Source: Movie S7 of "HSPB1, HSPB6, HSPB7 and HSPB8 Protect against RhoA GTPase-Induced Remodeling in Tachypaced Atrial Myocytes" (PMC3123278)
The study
The authors use HL-1 cells, a line derived from adult mouse atria, as an in vitro model of atrial fibrillation. Cells are electrically field-stimulated at a fast rate (tachypacing, 4 Hz) or a normal rate (1 Hz). The authors test whether overexpressing each of the ten human small heat shock proteins (HSPB1 to HSPB10) alters the effects of tachypacing on the cells.

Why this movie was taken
It is one of a series with one movie per HSPB member, plus normally paced and tachypaced controls. Here, HL-1 myocytes transiently transfected to overexpress HSPB5 were tachypaced at 4 Hz for 8 hours, then loaded with the calcium dye Fluo-4-AM (green, brighter when calcium rises). The methods say live recording was done at 37°C during 1 Hz stimulation, on a Nipkow confocal system with a 40x objective. Single panel, 200 frames. The caption gives 2 ms between images; whether this matches the spacing of frames in the file is unsure. No clock or scale bar is visible in the frames shown.

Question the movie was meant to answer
What do the calcium transients look like in HSPB5-overexpressing myocytes after 8 hours of tachypacing?

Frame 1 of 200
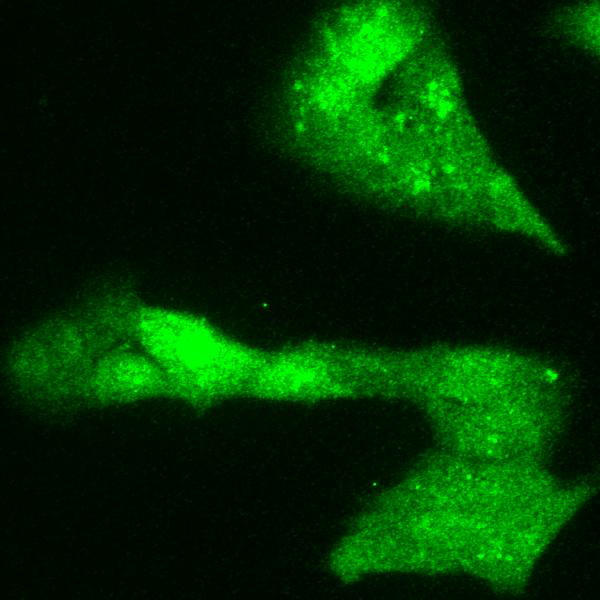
These are HL-1 atrial myocytes, a chain of touching cells plus a separate tapering cell or small group, all loaded with Fluo-4, which reports cytosolic calcium. In an atrial myocyte, each depolarisation opens L-type calcium channels; the entering calcium triggers ryanodine receptors to release far more from the sarcoplasmic reticulum. SERCA and the sodium-calcium exchanger then clear it, so every effective stimulus should give a quick rise and slower fall. Sustained rapid pacing is known to weaken this cycle, partly through reduced L-type current and damage to contractile and cytoskeletal proteins. HSPB5 (αB-crystallin) is a chaperone that binds actin, desmin and titin, so the test is whether cells carrying extra HSPB5 still make transients after 8 hours at 4 Hz.

Dye fills the cell bodies here, and the cells keep their spread shapes and contacts, so they have probably stayed intact through pacing. Whether they are at rest or mid-transient cannot be read from one frame. The much brighter cell in the chain may hold more calcium, or simply be thicker or carry more dye. The bright granules, most obvious in the separate cells, are probably dye trapped in organelles. Nothing marks which cells took up the HSPB5 construct.

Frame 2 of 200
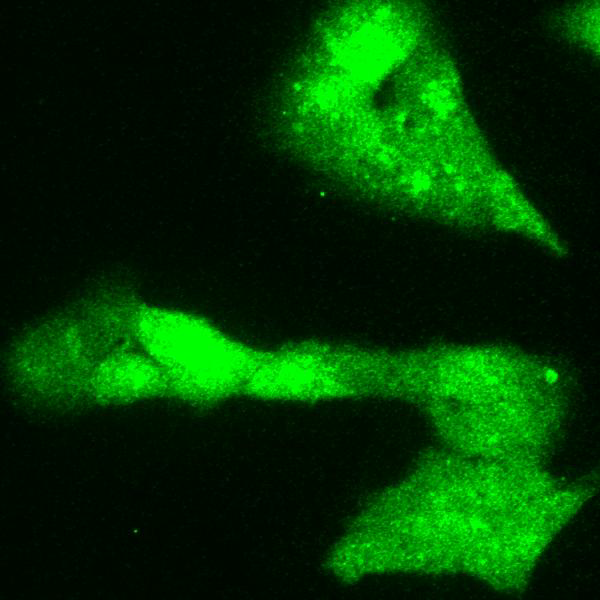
No calcium release can be read from this step, because every cell brightens by a similar fraction. Fluo-4 gains roughly a sixth to a quarter in the broad cells, in the separate tapering cell or group, in a further cell only partly in view at the edge of the field, and equally in the pale cell at the end of the chain. Calcium release depends on each cell's own L-type current, sarcoplasmic reticulum load and ryanodine receptors, so unconnected cells of such different dye content would hardly rise by the same proportion.

A change in illumination explains this better. The normally paced and tachypaced control movies of the series carry the same quick brightness flicker on top of their calcium transients, and both begin with an unusually dim first frame.

The brightest cell rises least only because much of it is already saturated. A transient too small to stand out from the flicker cannot be excluded in any cell.

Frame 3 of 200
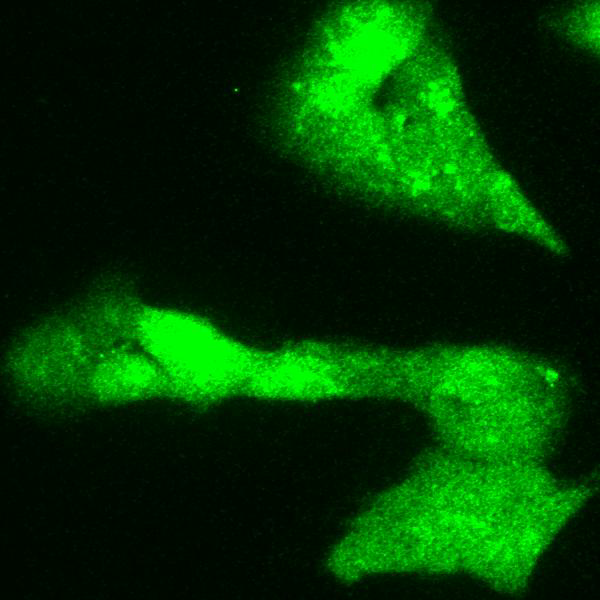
Cytosolic calcium shows no separate change here. Fluo-4 gains only about one to three per cent in the broad cells, the tapering cell or group and the pale cell alike, which fits the top of the shared illumination flicker better than the plateau of a transient. Calcium spreading from many release sites would brighten cells to different degrees, according to how much each releases, and no cell stands out.

The saturated chain cell can report neither a rise nor a fall. The granule at the edge of the upper broad cell looks lobed, as a small cluster of dye-filled organelles would. Pixel noise at this brightness is enough to make its lobes come and go, so there is no need to invoke contraction or organelle movement.

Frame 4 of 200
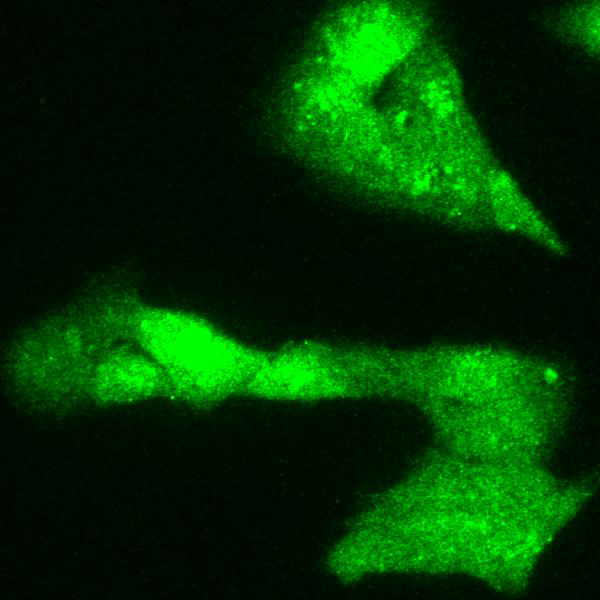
The cells dim together, but this is probably not calcium clearance. Fluo-4 drops about a tenth in both broad cells and by the same fraction in the pale cell, with a similar loss in the tapering cell or group. SERCA and the sodium-calcium exchanger work at rates set by each cell, so removal would differ between cells and would usually take several hundred milliseconds to finish. A fall that is proportional everywhere fits the illumination flicker returning toward its low point.

The saturated chain cell and the granule at the edge of the upper broad cell lose less because both lie near the ceiling of the recording, not because they keep their calcium. The frames so far therefore hold no evidence that these cells answered a stimulus, or that they failed to, since they may cover only a small part of one beat.

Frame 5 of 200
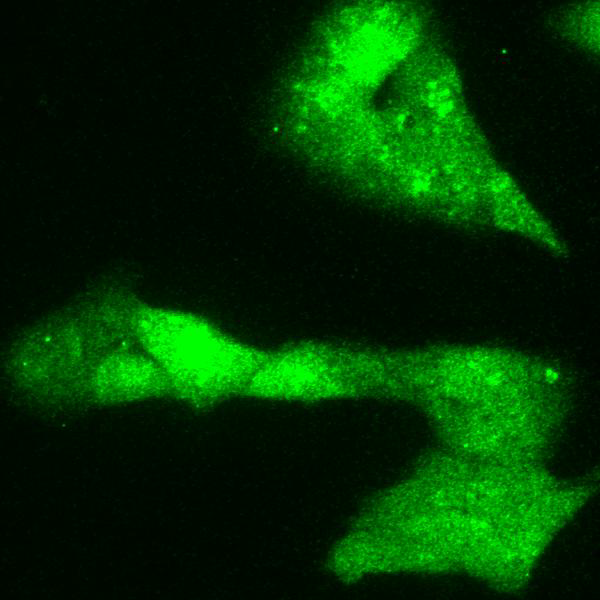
All the cells dim slightly further, again together, so the change still reports the light reaching the dye and not calcium removal. Fluo-4 falls another three to five per cent in the broad cells, the pale cell and the tapering cell or group, completing a rise and fall of about four frames. The matching fractions argue against SERCA and exchanger activity, which would differ from cell to cell.

No cell contracts or shifts visibly, and the granule at the upper broad cell's edge keeps its place and its lobed form within the noise, so focus change is not needed either. New pinpoints over the pale cell also occur outside cells and are probably noise or debris rather than local calcium sparks.

In the control movies one 1 Hz beat takes about 30 frames, or roughly 33 ms per frame. If that holds here, these five frames span less than a fifth of a beat, too little to judge the cells' response.

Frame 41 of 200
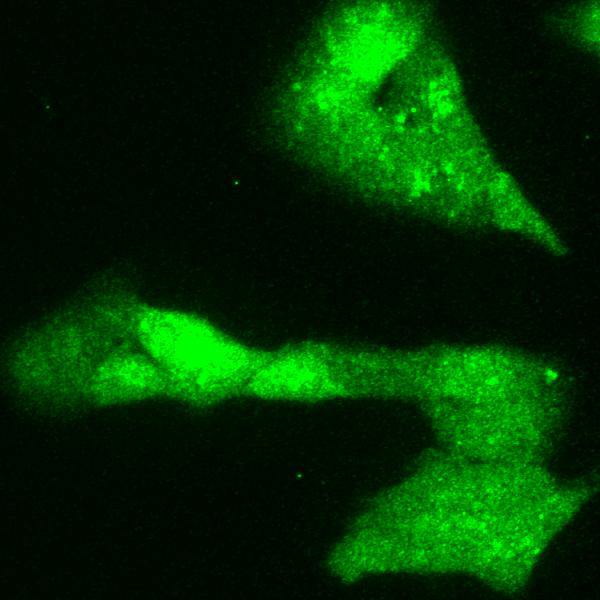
One small area now makes a real calcium transient, while the rest of the field stays almost flat. At the outer end of the lower broad cell, in a rounded lobe that may be a separate small cell, Fluo-4 jumps by about a tenth within one frame, at frame 26, and sinks back over the next 15 to 20. A fast rise and slow fall confined to one place is what ryanodine receptor release followed by SERCA and exchanger removal should look like.

The quick brightening and dimming every four frames continues in all cells by the same fraction, including the pale cell, so it remains illumination flicker. Apart from it, the body of the lower broad cell gains only one or two per cent, and the bright cell's neighbour, the pale cell and the tapering group show no clear rise at that moment.

Resting signal does not climb and cell outlines hold, so there is no sign of progressive calcium overload. Most of these cells either were not excited or released very little calcium.

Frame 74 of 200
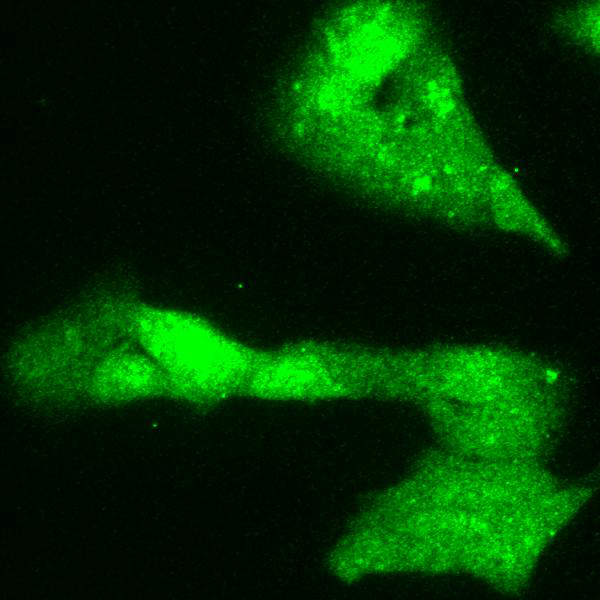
The lobe at the outer end of the lower broad cell releases calcium again, at frame 56, 30 frames after its previous rise. That matches the beat spacing in the control movies, so the 1 Hz stimulus is probably being delivered and frames are about 33 ms apart. Fluo-4 rises there by about a tenth within a frame and has mostly decayed by now, as SERCA and the exchanger would restore it.

The cell partly in view at the edge of the field also rises, but differently: from about frame 59 it gains roughly a fifth over six frames, then falls very slowly. Such slow release and removal suggest weak, poorly synchronised ryanodine receptor opening and sluggish reuptake, although only a corner of this cell can be seen.

The other cells stay almost flat apart from the shared flicker. With a working stimulus, their silence points to failed excitation or very small release. A border sets off the tip of the tapering group, which probably contains at least two cells.

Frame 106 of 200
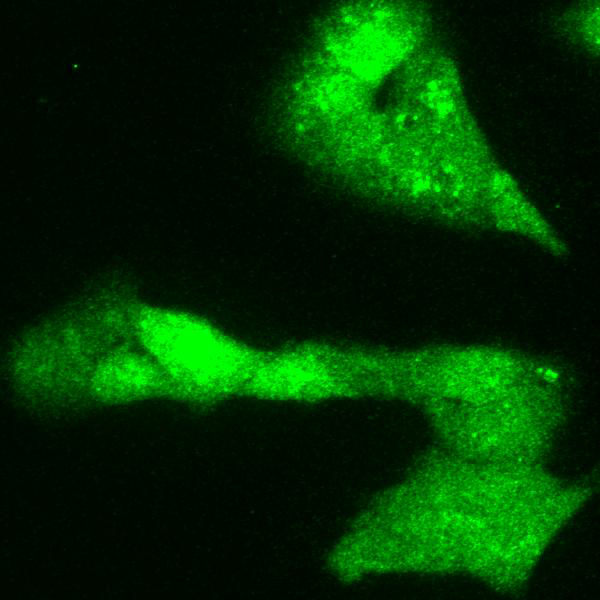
The local calcium rhythm continues without spreading. The lobe at the outer end of the lower broad cell rises once more at frame 86, again 30 frames after the last beat, and has returned near its resting level by now. Its release is small, under a tenth here, but it has recovered between stimuli, so its sarcoplasmic reticulum is probably refilled by SERCA each time.

The cell partly in view at the edge makes no new rise at this beat. Its Fluo-4 is still sinking slowly from its earlier event, by several per cent over this interval, so calcium removal there lasts longer than one stimulus interval.

The broad cell bodies, the chain neighbour, the pale cell and the tapering group change by about one per cent or less with the beat. Gap junctions could in principle carry excitation along the touching chain, but no calcium rise of similar size follows there. Resting signal is steady, with little bleaching. The granule cluster at the upper broad cell's edge is unchanged within noise.

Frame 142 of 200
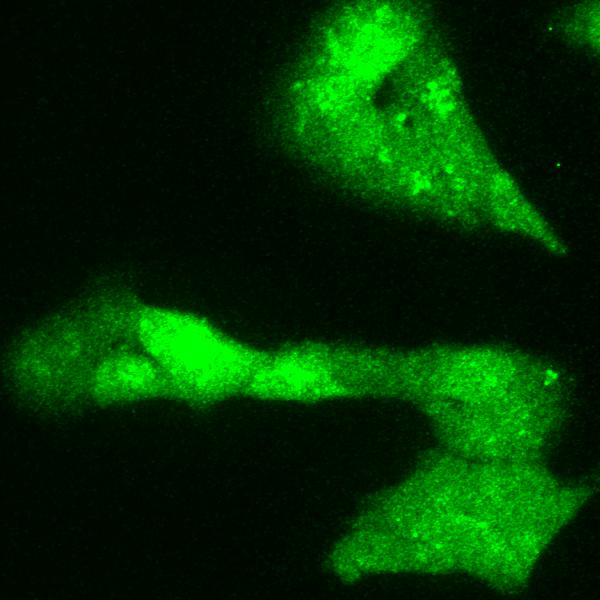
Calcium still cycles at 1 Hz only at the outer end of the lower broad cell. Its Fluo-4 jumps within one frame at frame 116, on the same 30-frame schedule, and declines over roughly 20 frames, more than half a second. The steady timing and similar size show that release there is not running down. The signal fades from this end toward the cell body, where the gain is near one per cent. Either a separate small cell lies at this end, or only part of the cell releases calcium.

The cell partly in view at the edge again skips this beat, and its signal keeps falling slowly.

The broad cell bodies, the chain and the tapering group brighten and dim together about every four frames by equal fractions, which is the illumination flicker; its cycle is slightly longer than four frames, so its phase drifts. No delayed beat is needed to explain it.

The granules and the dark inclusion in the tapering group keep their positions and contrast within noise, and the cells keep their shape and contacts.

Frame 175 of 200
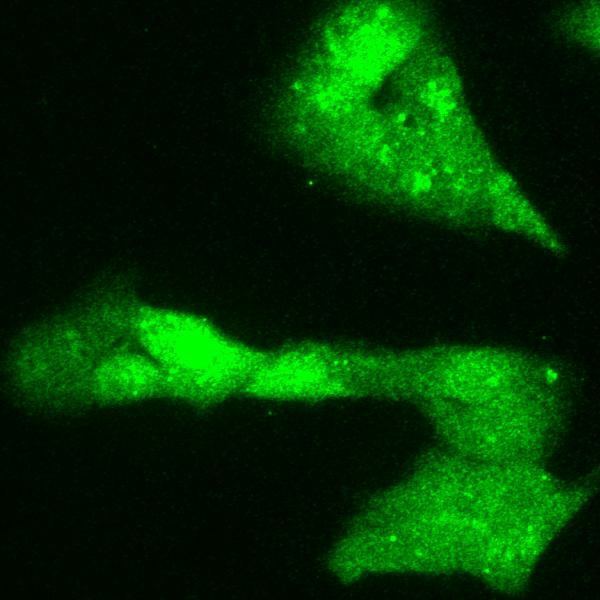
The responding lobe completes another calcium transient, rising at frame 146 and returning to its low point by this frame. It has answered every 30 frames with no missed beat, so the pacing is regular and its stores are probably being reloaded between stimuli.

The cell partly in view at the edge has not risen in this interval and is now close to its lowest signal so far. If each 30 frames is one stimulus, it has missed several in a row, which fits either a cell too refractory or too depleted to answer every beat, or spontaneous release at its own slow rate.

The rest of the chain and the tapering group remain almost flat apart from the shared four-frame flicker. Their weaker appearance here compared with brighter frames is illumination phase, not calcium clearance. In the control movies the beat still stands out clearly above the same flicker, so a transient of that size would have been seen here.

The new bright specks in the chain neighbour last one frame and resemble specks outside cells, so they are not good evidence for calcium sparks.

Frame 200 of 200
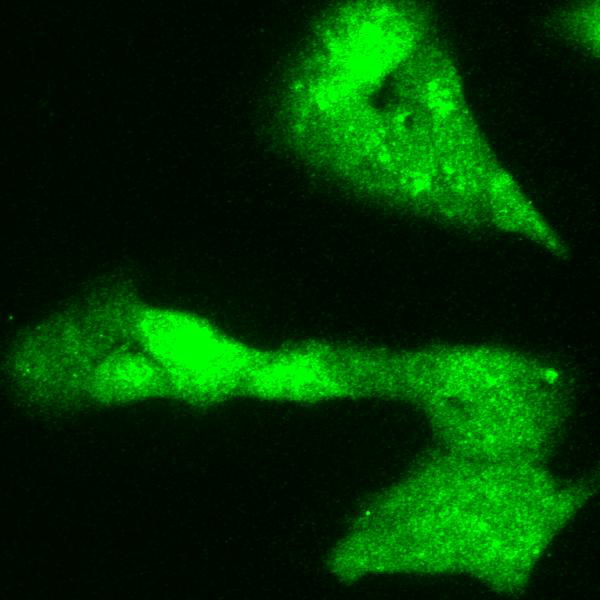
The lobe at the outer end of the lower broad cell fires again at frame 176, its sixth visible rise at 30-frame spacing, and decays before the movie ends. The cell partly in view at the edge then makes its second slow rise, starting about three frames later and gaining roughly a quarter by frame 186. This comes about 120 frames after its first, so it may answer only every fourth stimulus; with two events, a slow spontaneous rhythm is also possible.

The broad cells' slight brightening in the last frame is the shared flicker and not the start of a release, since the bright chain cell and the pale cell brighten with it.

Most cells end as they began, with steady resting signal and no contraction or visible damage, but also almost no calcium transient. Extra HSPB5 therefore did not visibly preserve calcium release across this field. Whether these particular cells took up the construct is unmarked, and saturation hides most of the brightest cell.

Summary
In HL-1 atrial myocytes, a stimulus opens L-type calcium channels, and the entering calcium triggers ryanodine receptors to release more from the sarcoplasmic reticulum. SERCA and sodium-calcium exchange then clear it. Fluo-4 reports only the cytosolic calcium; the transporters are inferred.

Most myocytes here barely run this cycle. All cells brighten and dim about every four frames by the same fraction, about 17% wherever the recording is not saturated. The normally paced and tachypaced controls show the same flicker on top of their transients, so it is illumination, not calcium; the fine bands in the kymograph are this flicker. Beneath it, a lobe at the outer end of the lower broad cell makes real transients of about 10% at frames 26, 56, 86, 116, 146 and 176. A cell partly in view rises slowly from about frames 59 and 179. Elsewhere the beat changes Fluo-4 by about 1% or less.

The controls beat every 30 frames too. If that is the 1 Hz stimulus, frames are about 33 ms apart and the movie lasts about 6.7 s; 2 ms would be far too fast.

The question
After 8 hours of tachypacing, the HSPB5-treated myocytes in this field show almost no calcium transient, apart from one small responding lobe and one slow, infrequent responder. In the normally paced control, average cell signal more than doubles with each beat; in the tachypaced control it changes by about 30%. Both are far larger than here, and the HSPB6 movie also shows clear transients. The regular lobe indicates that stimuli were delivered, and the visible flicker shows that unsaturated cells could have reported a 10% rise.

This field therefore gives no sign that HSPB5 preserved calcium release. It is one field: transfected cells are unmarked, dye signal is high, and the brightest cell is largely saturated. High resting calcium could also leave Fluo-4 little range. Replicate fields are needed before drawing a conclusion about HSPB5.

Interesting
1. Only the outer end of the lower broad cell follows each stimulus, with the signal fading toward the cell body. It may be a separate small cell with preserved release, or a part of the cell with better loaded stores. I favour a separate cell, because a rounded outline is visible there, but confidence is modest. A membrane stain, caffeine-evoked store release and a tagged HSPB5 construct would separate these.

2. The cell partly in view takes about 0.2 s to rise and more than 3 s to fall, and its two rises are about four beats apart. Slow SERCA uptake with long recovery could make it skip stimuli; spontaneous release is the alternative. Two events cannot decide. Longer recording with and without pacing, plus a voltage dye, would show whether action potentials fail or only calcium release does.

3. The tapering group contains bright granules and a dark inclusion that keep their places and contrast throughout. Dye-loaded organelles and a dye-excluding vacuole are plausible, perhaps reflecting stress or autophagy. That they are stable intracellular structures is likely; their identity, and any link to pacing, is a guess. LysoTracker and LC3 imaging in paced and control cells would help.

